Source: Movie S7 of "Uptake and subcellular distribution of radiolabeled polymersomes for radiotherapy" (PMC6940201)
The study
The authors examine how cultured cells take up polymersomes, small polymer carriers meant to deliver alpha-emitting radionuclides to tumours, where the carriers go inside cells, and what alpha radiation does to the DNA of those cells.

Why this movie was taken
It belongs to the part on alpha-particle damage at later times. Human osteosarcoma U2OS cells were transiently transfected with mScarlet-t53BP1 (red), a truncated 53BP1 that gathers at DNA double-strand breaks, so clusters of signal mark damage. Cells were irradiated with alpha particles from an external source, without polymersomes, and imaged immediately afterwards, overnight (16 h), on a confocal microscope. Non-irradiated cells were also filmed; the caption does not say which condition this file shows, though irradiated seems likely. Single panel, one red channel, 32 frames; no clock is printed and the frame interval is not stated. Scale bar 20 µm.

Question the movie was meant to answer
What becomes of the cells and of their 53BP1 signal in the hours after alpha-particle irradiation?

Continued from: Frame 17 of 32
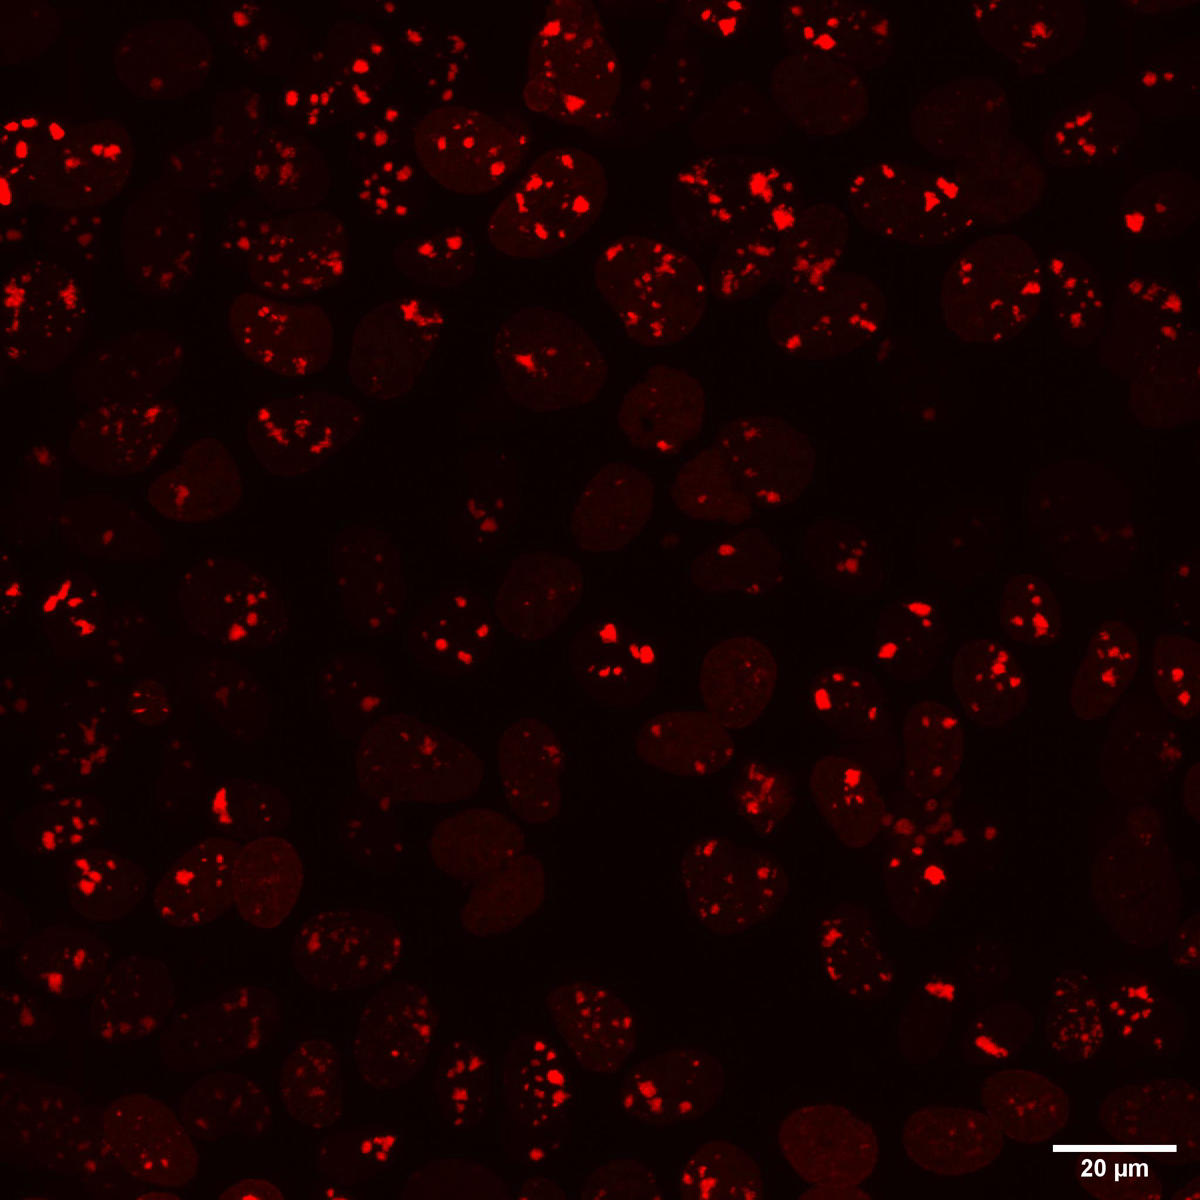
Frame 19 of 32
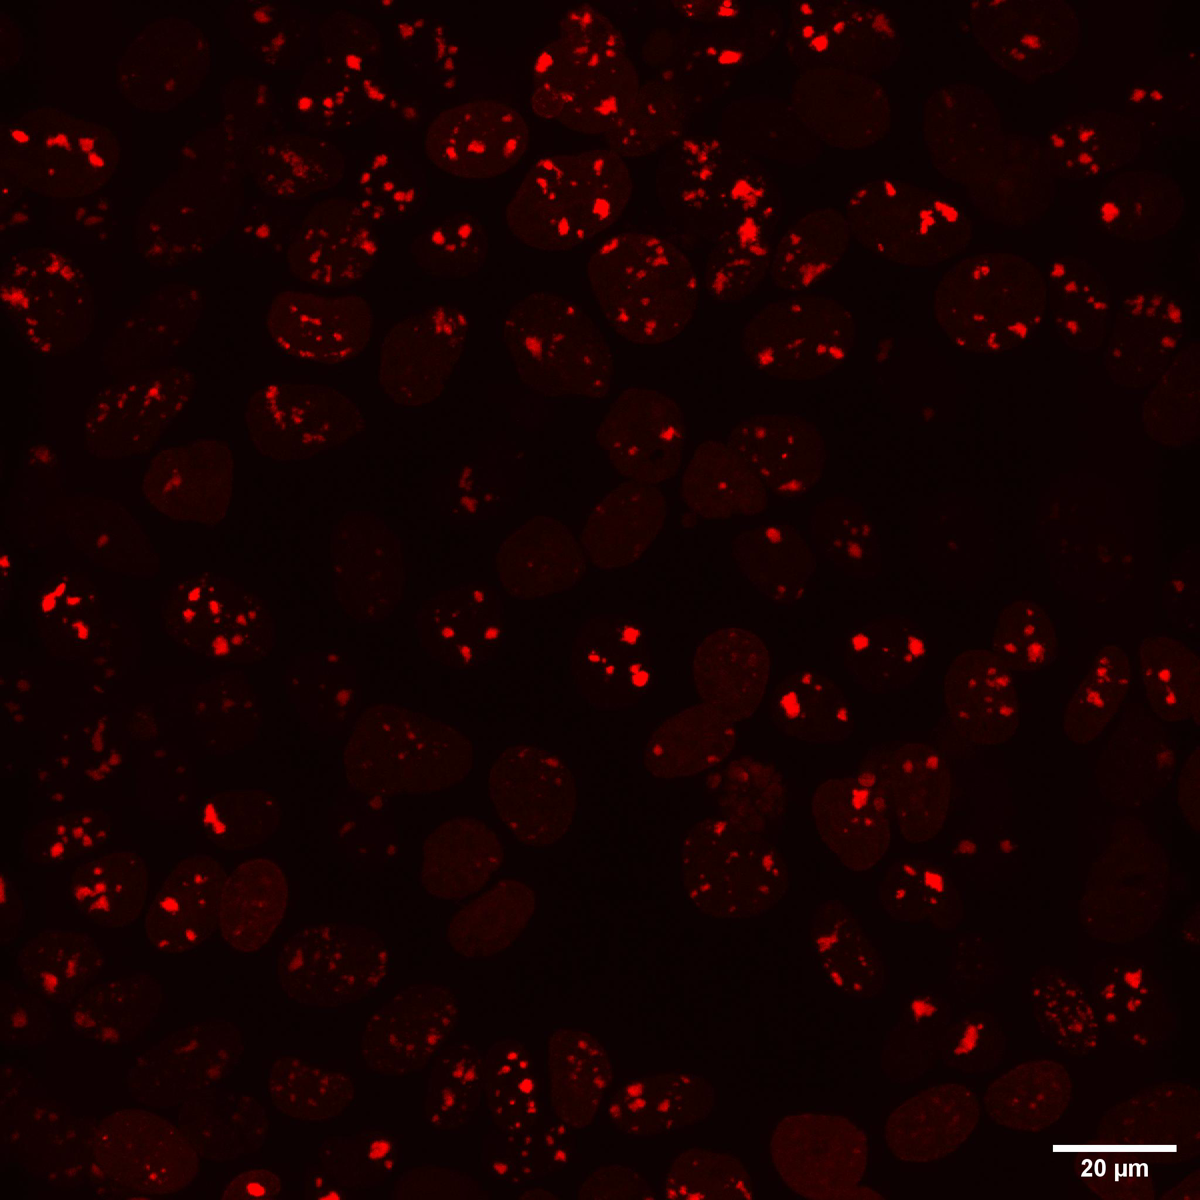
The second cell's daughters keep their post-mitotic damage marks, so these were not passing glimpses. The upper daughter has filled out to about 15 µm and holds a bright t53BP1 domain plus weaker spots. The lower keeps one compact focus. Unrepaired breaks or 53BP1 bodies over under-replicated DNA would both persist into G1 like this. The faint speck now lies against the lower daughter's edge, which modestly favours a micronucleus. The first cell's daughters separate; the upper keeps one or two small foci near its edge and the lower is still clear.

The compact lumps loosen into a dim cluster of small spheres pressed between nuclei that stay intact, as apoptotic remains breaking up would, and the second cluster moves over other nuclei separately. In the upper right, the mulberry-shaped nucleus has smoothed into a single, hazy round body without bright foci. Survival as a lobulated nucleus now looks likelier than apoptosis.

Elsewhere damage signalling is easing. The culture's focal signal is a little over half its early peak, and in well-followed nuclei it has fallen by a similar amount while the free pool has barely changed, so bleaching alone is a poor explanation. One nucleus still turns two large domains by about 50° as a rigid pair. No new division is evident.

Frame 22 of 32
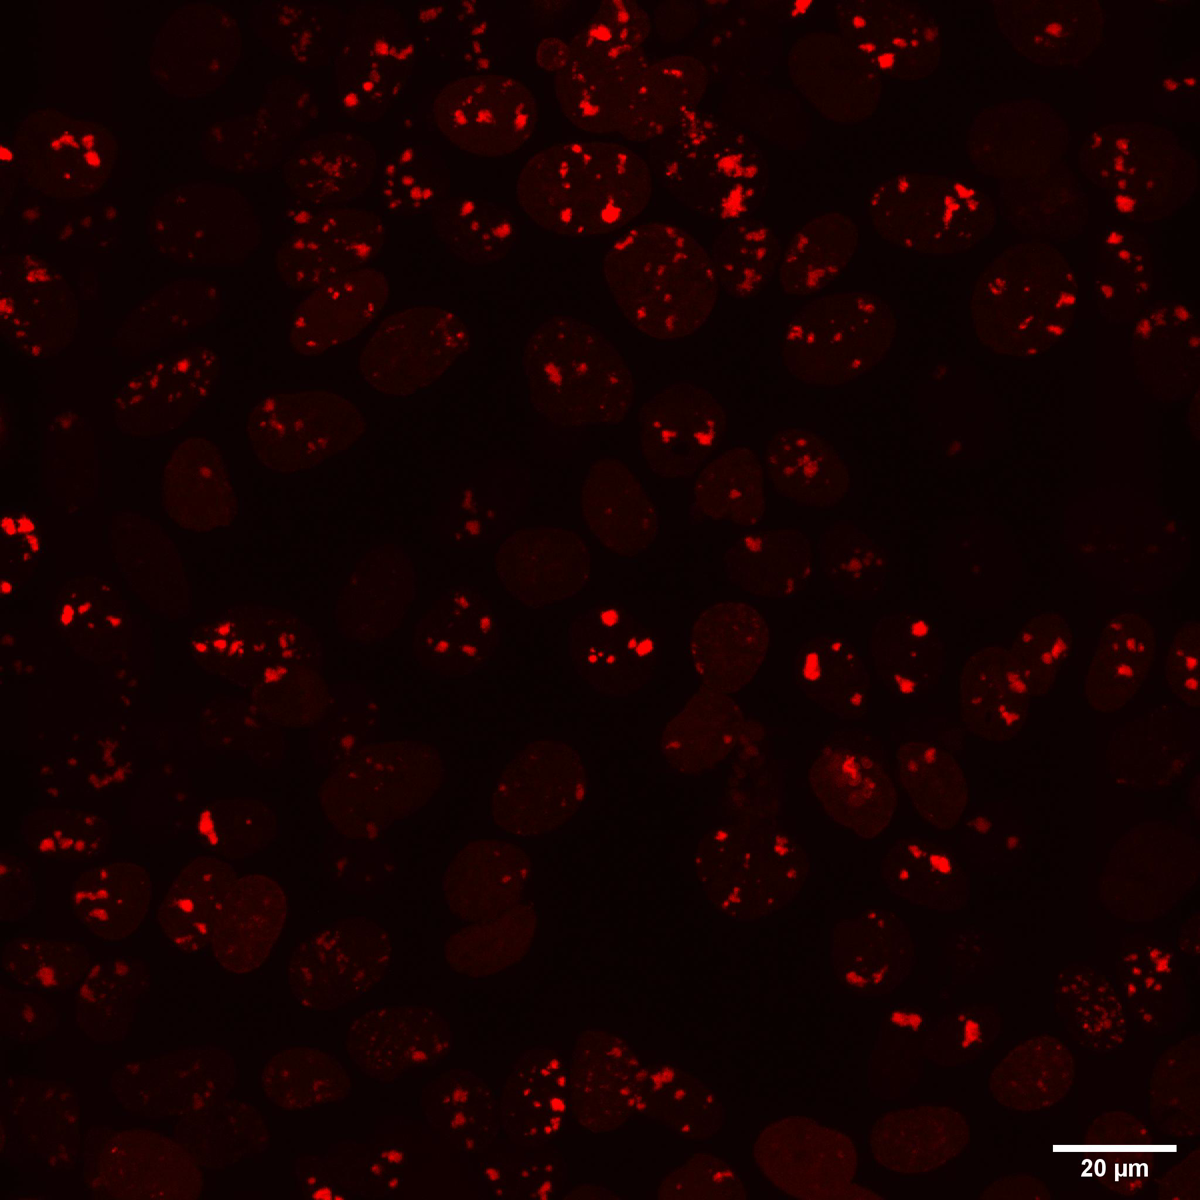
The damaged cells hold many of their breaks through continued nuclear turning. Right of the centre of the field, one nucleus rotates almost a half turn, about 45–50° per interval. Its row of t53BP1 foci swings from the lower to the upper border, always opposite the same lone focus. This confirms rotation of the whole nucleus, probably driven by the cytoskeleton, with little repair in this cell. Across the culture, though, focal signal is now about half its early peak.

The second dividing cell's daughters stay marked. The upper one gains a second cluster opposite its bright domain, through further recruitment or tilt, and the lower keeps its focus while its outline becomes lobed. The first cell's upper daughter now shows brighter foci at the edge where the first small one appeared, while its sister stays clear. This gradual growth favours late-assembled 53BP1 bodies or newly opened breaks over a passing optical section.

A hazy, lumpy mass passes over another nucleus, then leaves it intact, again supporting mobile remains. The looser cluster of small spheres nearby keeps fading between intact nuclei, so it is most likely breaking down. No new division is evident.

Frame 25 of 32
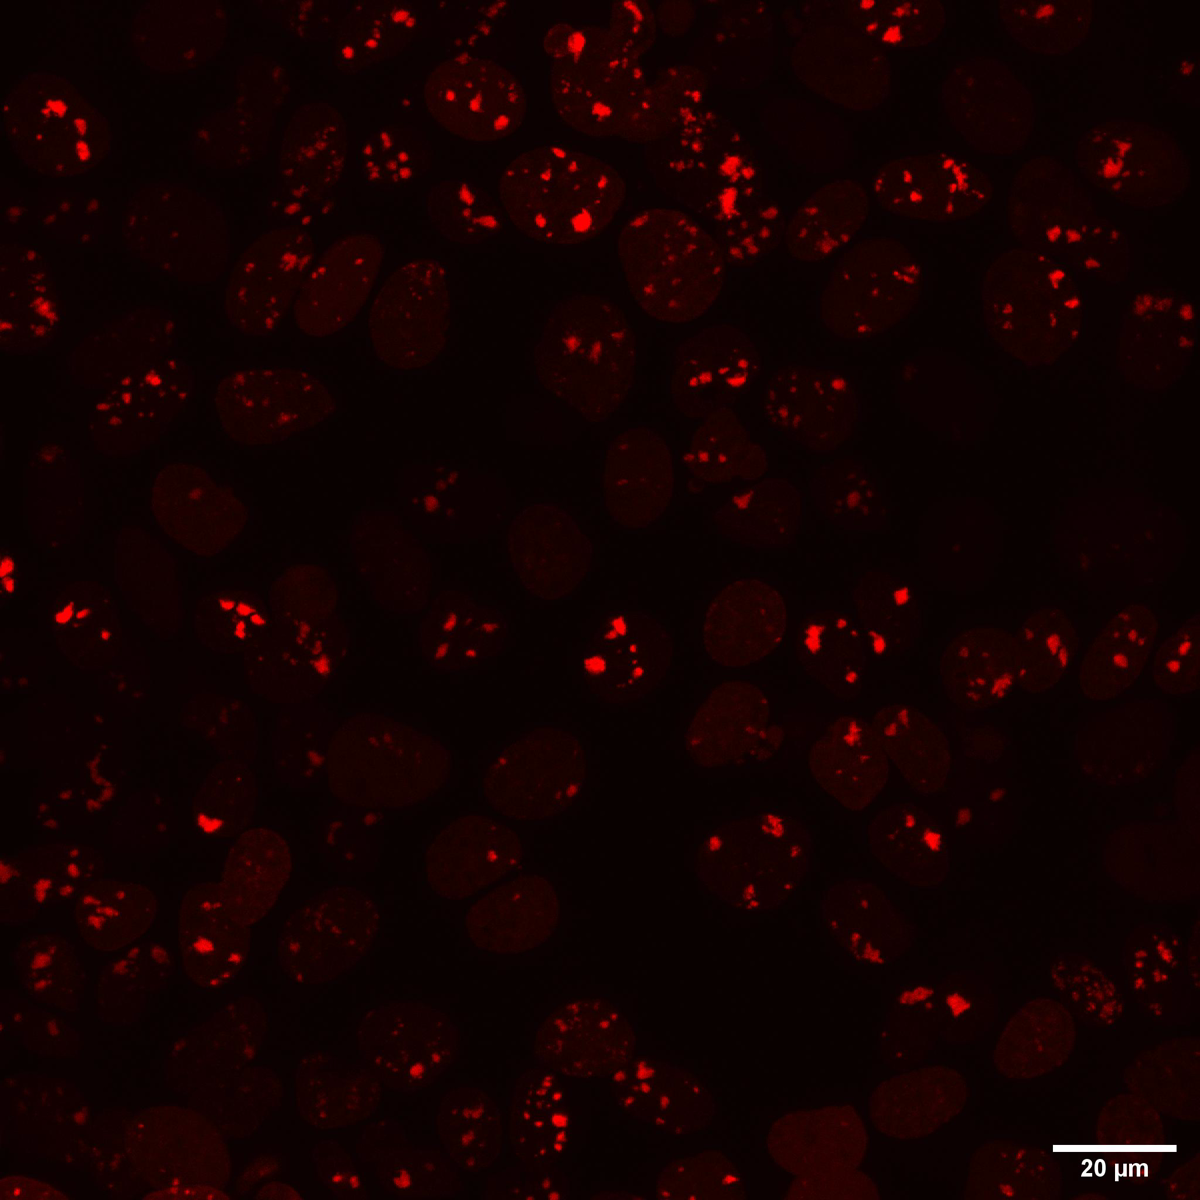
The second dividing cell's daughters now carry more marked chromatin. The lower one has gone from one compact t53BP1 focus to about three, across consecutive views, and the upper shows a chain of foci between its two clusters. Continued G1 recruitment, or breaks opening as replication begins, could add marks; a turning, lobed nucleus bringing foci into the optical section could look the same. The faint speck still follows the lower daughter, which supports a micronucleus. Neither daughter shows signs of clearing its damage. In the first cell's pair, the upper daughter's focus has brightened and the lower gains its first small one, so both sisters are now marked.

Older damage partly persists while nuclei turn independently. An oval nucleus in the upper right swings clockwise by roughly 150°, and a heavily marked nucleus near the centre turns anticlockwise by about 100°. Both slow before the interval ends. Opposite directions rule out drift of the whole field and point to each cell's own cytoskeleton. Their main domains survive the turns, but the oval's have weakened by about a third, and the culture holds only about two fifths of its peak focal signal. No new division is evident.

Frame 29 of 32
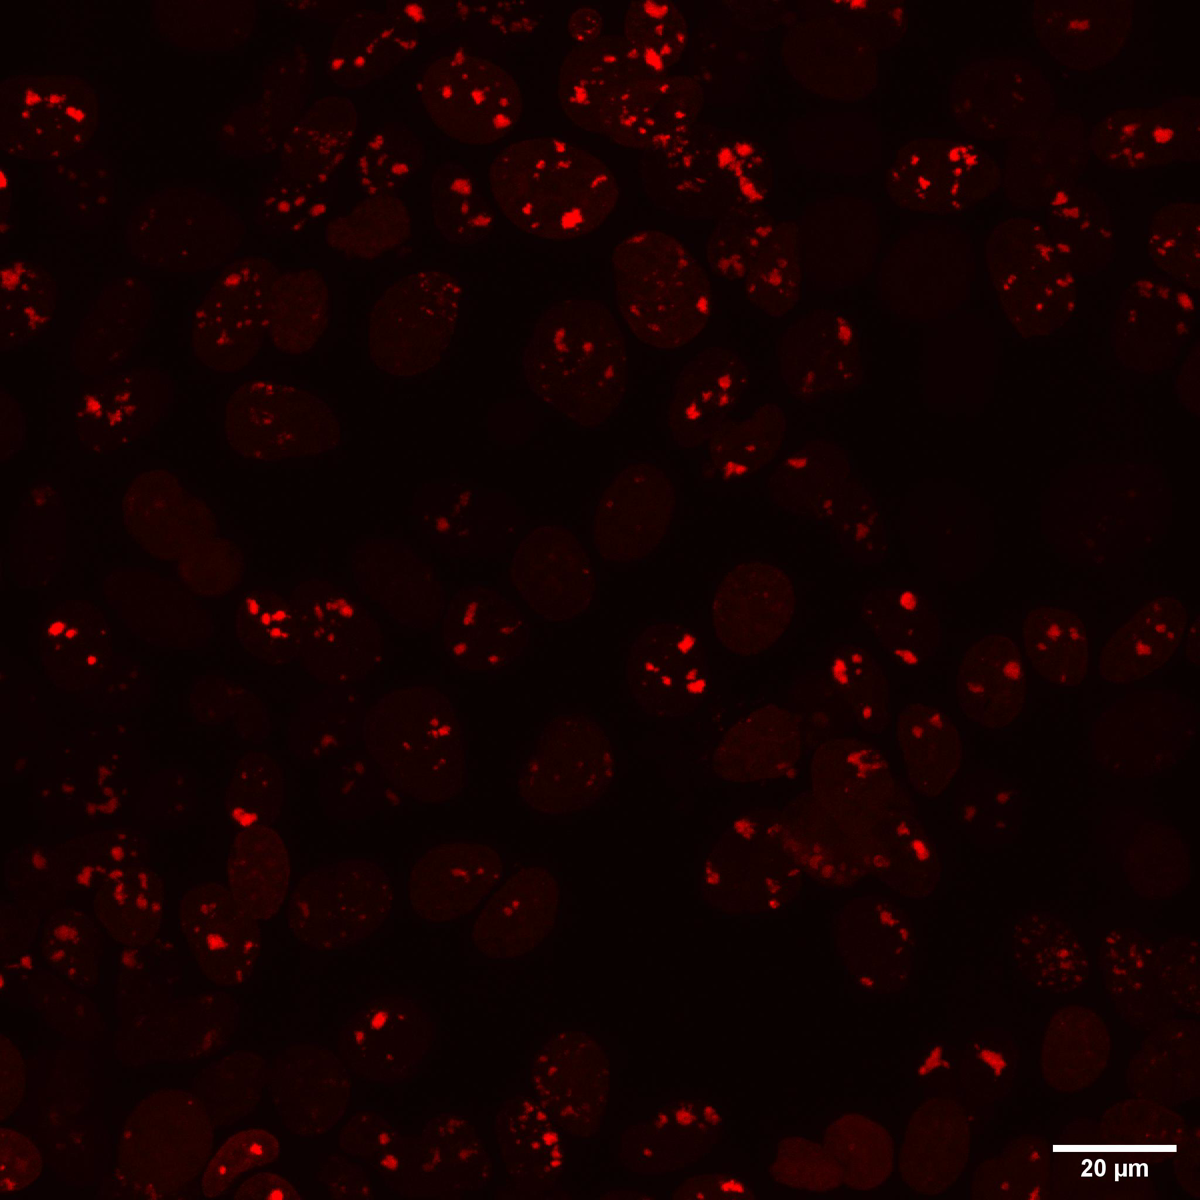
Two more cells complete division, and both carried visible damage. In the upper right, a nucleus with a cluster and several smaller t53BP1 foci turns, becomes notched as its foci weaken, then gives way to a dim pool roughly 25 µm across before two faint bodies about 15 µm apart appear. In the upper left, a nucleus that held five or six bright foci loses them within one interval, rounds and dims, then yields two compact bodies that move apart to about 18 µm. Both repeat the fading of foci before envelope breakdown seen in the second cell, which fits pre-mitotic release of 53BP1 better than sudden repair. Neither pair of daughters shows clear foci yet. Moderate marking therefore does not always hold the checkpoint, though the most heavily marked nuclei still do not divide. At the lower edge another cell becomes a dim pool, then one compact body appears, its sister probably outside the field.

The second cell's daughters remain marked, and both of the first cell's daughters now hold bright foci. A large nucleus left of centre, whose several early foci had faded to faint spots, shows a bright group again, through re-marking or turning.

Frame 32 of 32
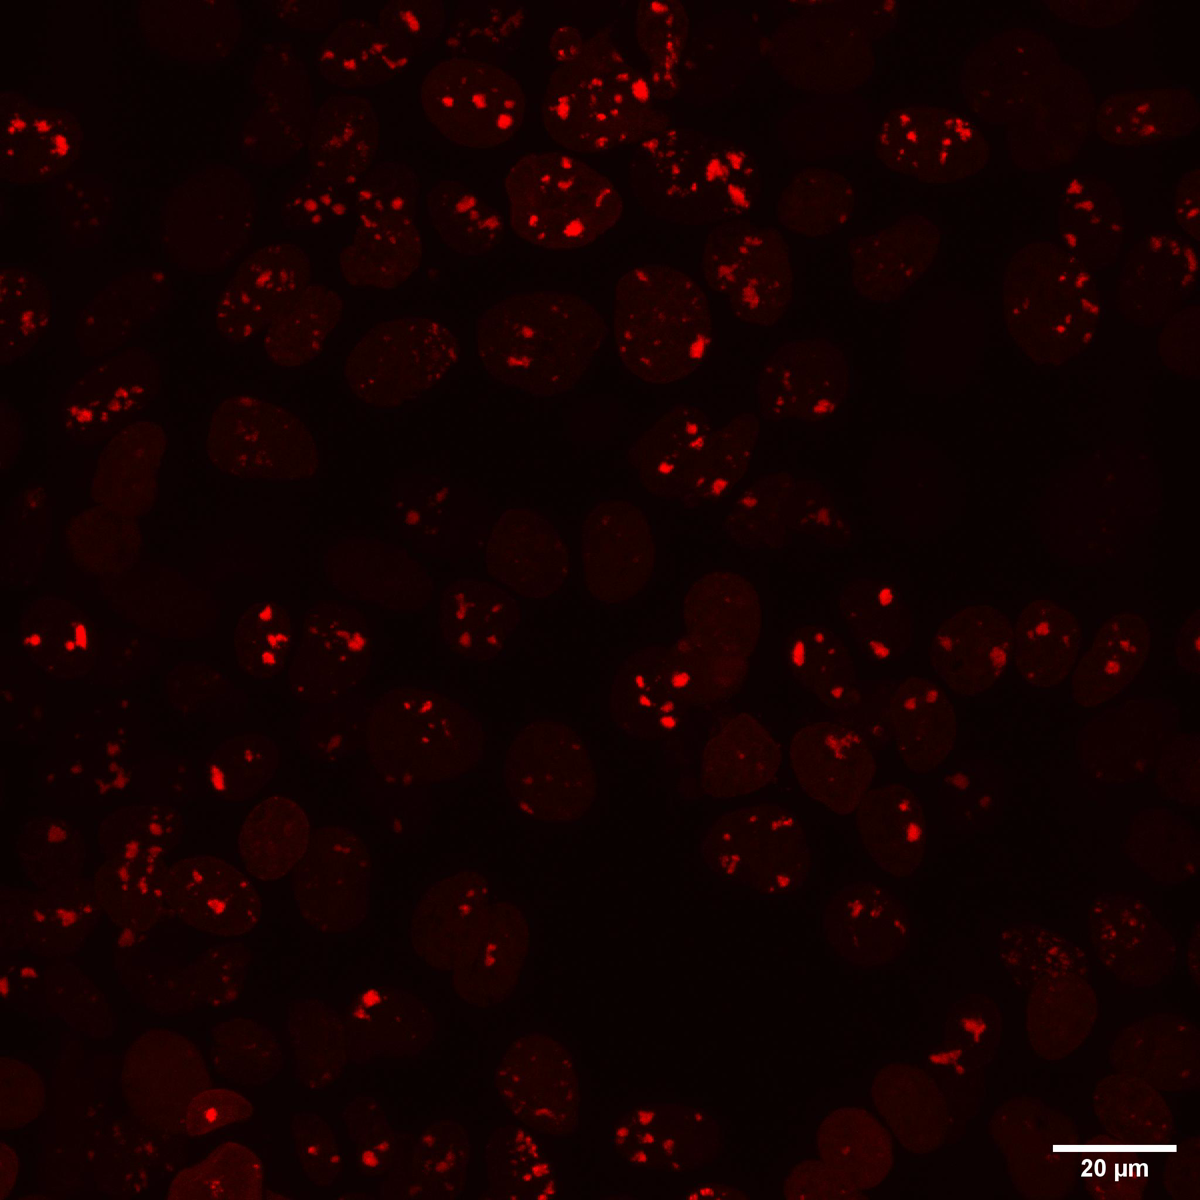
The upper-right cell that divided with visible damage now re-marks DNA in its daughters. Over this interval its two faint bodies fill out into brighter nuclei about 12–15 µm across, as expected when rebuilt envelopes import t53BP1. One daughter gains several small foci and the other one or two near its edge. G1 recruitment to inherited breaks or under-replicated DNA fits this better than full repair before mitosis, although the large parental cluster is not seen again. In the upper-left pair, the lower daughter also gains faint foci, so loss of the parent's foci before mitosis was not proof of mended DNA. The first cell's daughters both keep theirs.

The hazy lumps have left the cells they covered, exposing intact nuclei, and probably now lie about 30 µm away, still consistent with mobile remains.

At the film's end, damage signalling is much reduced but not gone. Focal t53BP1 is about a third of its early peak and foci are about half as many, although free reporter in well-followed nuclei is nearly unchanged. Many heavily marked nuclei still hold large domains and have not visibly divided, while several less marked cells have. The decline is probably partial repair, with bleaching and focus contributing; without a control, not every focus can be attributed to alpha particles.

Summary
Double-strand breaks alter nearby histones, and mScarlet-t53BP1 gathers there from the nucleoplasm. Times below assume 32 evenly spaced frames over 16 h. At the start, most nuclei already hold large t53BP1 domains, some in rows as expected along alpha tracks. For about 2–3 h (frames 1–7) nuclei load still more reporter: focal signal rises by roughly 30% while the free pool dims and total reporter stays level. Two pairs of bright, nearly even nuclei, probably sisters just out of mitosis, fill with foci in this period. Focal signal then declines from about 4 h, to near half its peak by frame 19 and about a third by frame 32, as foci fall from roughly 600 to 300. Nuclei meanwhile bend, migrate and rotate, carrying their domains as sets.

From about 6 h (frames 13–16), one nearly unmarked and one marked cell divide. By about 14–15 h two more marked cells divide, and another at the lower edge appears to. In the marked cells the foci fade shortly before the envelope breaks down, and foci reappear in daughters. One oval nucleus instead becomes mulberry-shaped, loses its foci and smooths again without visibly dividing (frames 12–19).

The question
The movie answers the question largely. Damage signalling first grows, then partly resolves. In well-followed nuclei the free pool stays level from frame 7 while foci lose most of their signal, so bleaching alone is unlikely, though focus and bleaching may contribute. Even so, large domains outlast the night in many cells, including one nucleus right of centre that keeps its bright edge domain. In other work on U2OS cells, alpha-induced 53BP1 foci doubled in number over 2 h and did not decline until 13 h (PMC7555951); the rise here matches, the decline is earlier. Lightly or moderately marked cells can divide (frames 13–16 and 25–29). The most heavily marked were not seen dividing, consistent with checkpoint arrest, and little death was confirmed. Without a stated condition or control, the movie cannot attribute every focus to alpha particles or prove repair.

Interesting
1. Heavily marked nuclei rotate within intact cells, some by 45–50° per interval and in opposite directions. Cytoskeletal motors probably turn them; whether damage promotes this is unknown. I am confident of rotation. Testing: compare irradiated and control nuclei in 3D, with dynein or actin inhibited.

2. Foci fade before mitosis and reappear in daughters, unequally between sisters. Breaks may be inherited, or 53BP1 bodies may mark under-replicated DNA. The fading and reappearance are fairly certain, their cause is not. The even, paired nuclei that fill with foci in the first hours may be the same process in cells irradiated during mitosis. Testing: track lineages with a cell-cycle reporter and label MDC1 or γH2AX, which mark breaks during mitosis.

3. Reporter-positive lumps move tens of micrometres over nuclei that are later exposed intact, in at least two separate masses. A living cell may be carrying apoptotic remains. I am moderately sure they are mobile, unsure of engulfment. Testing: add membrane, lysosome and caspase markers and image in 3D.

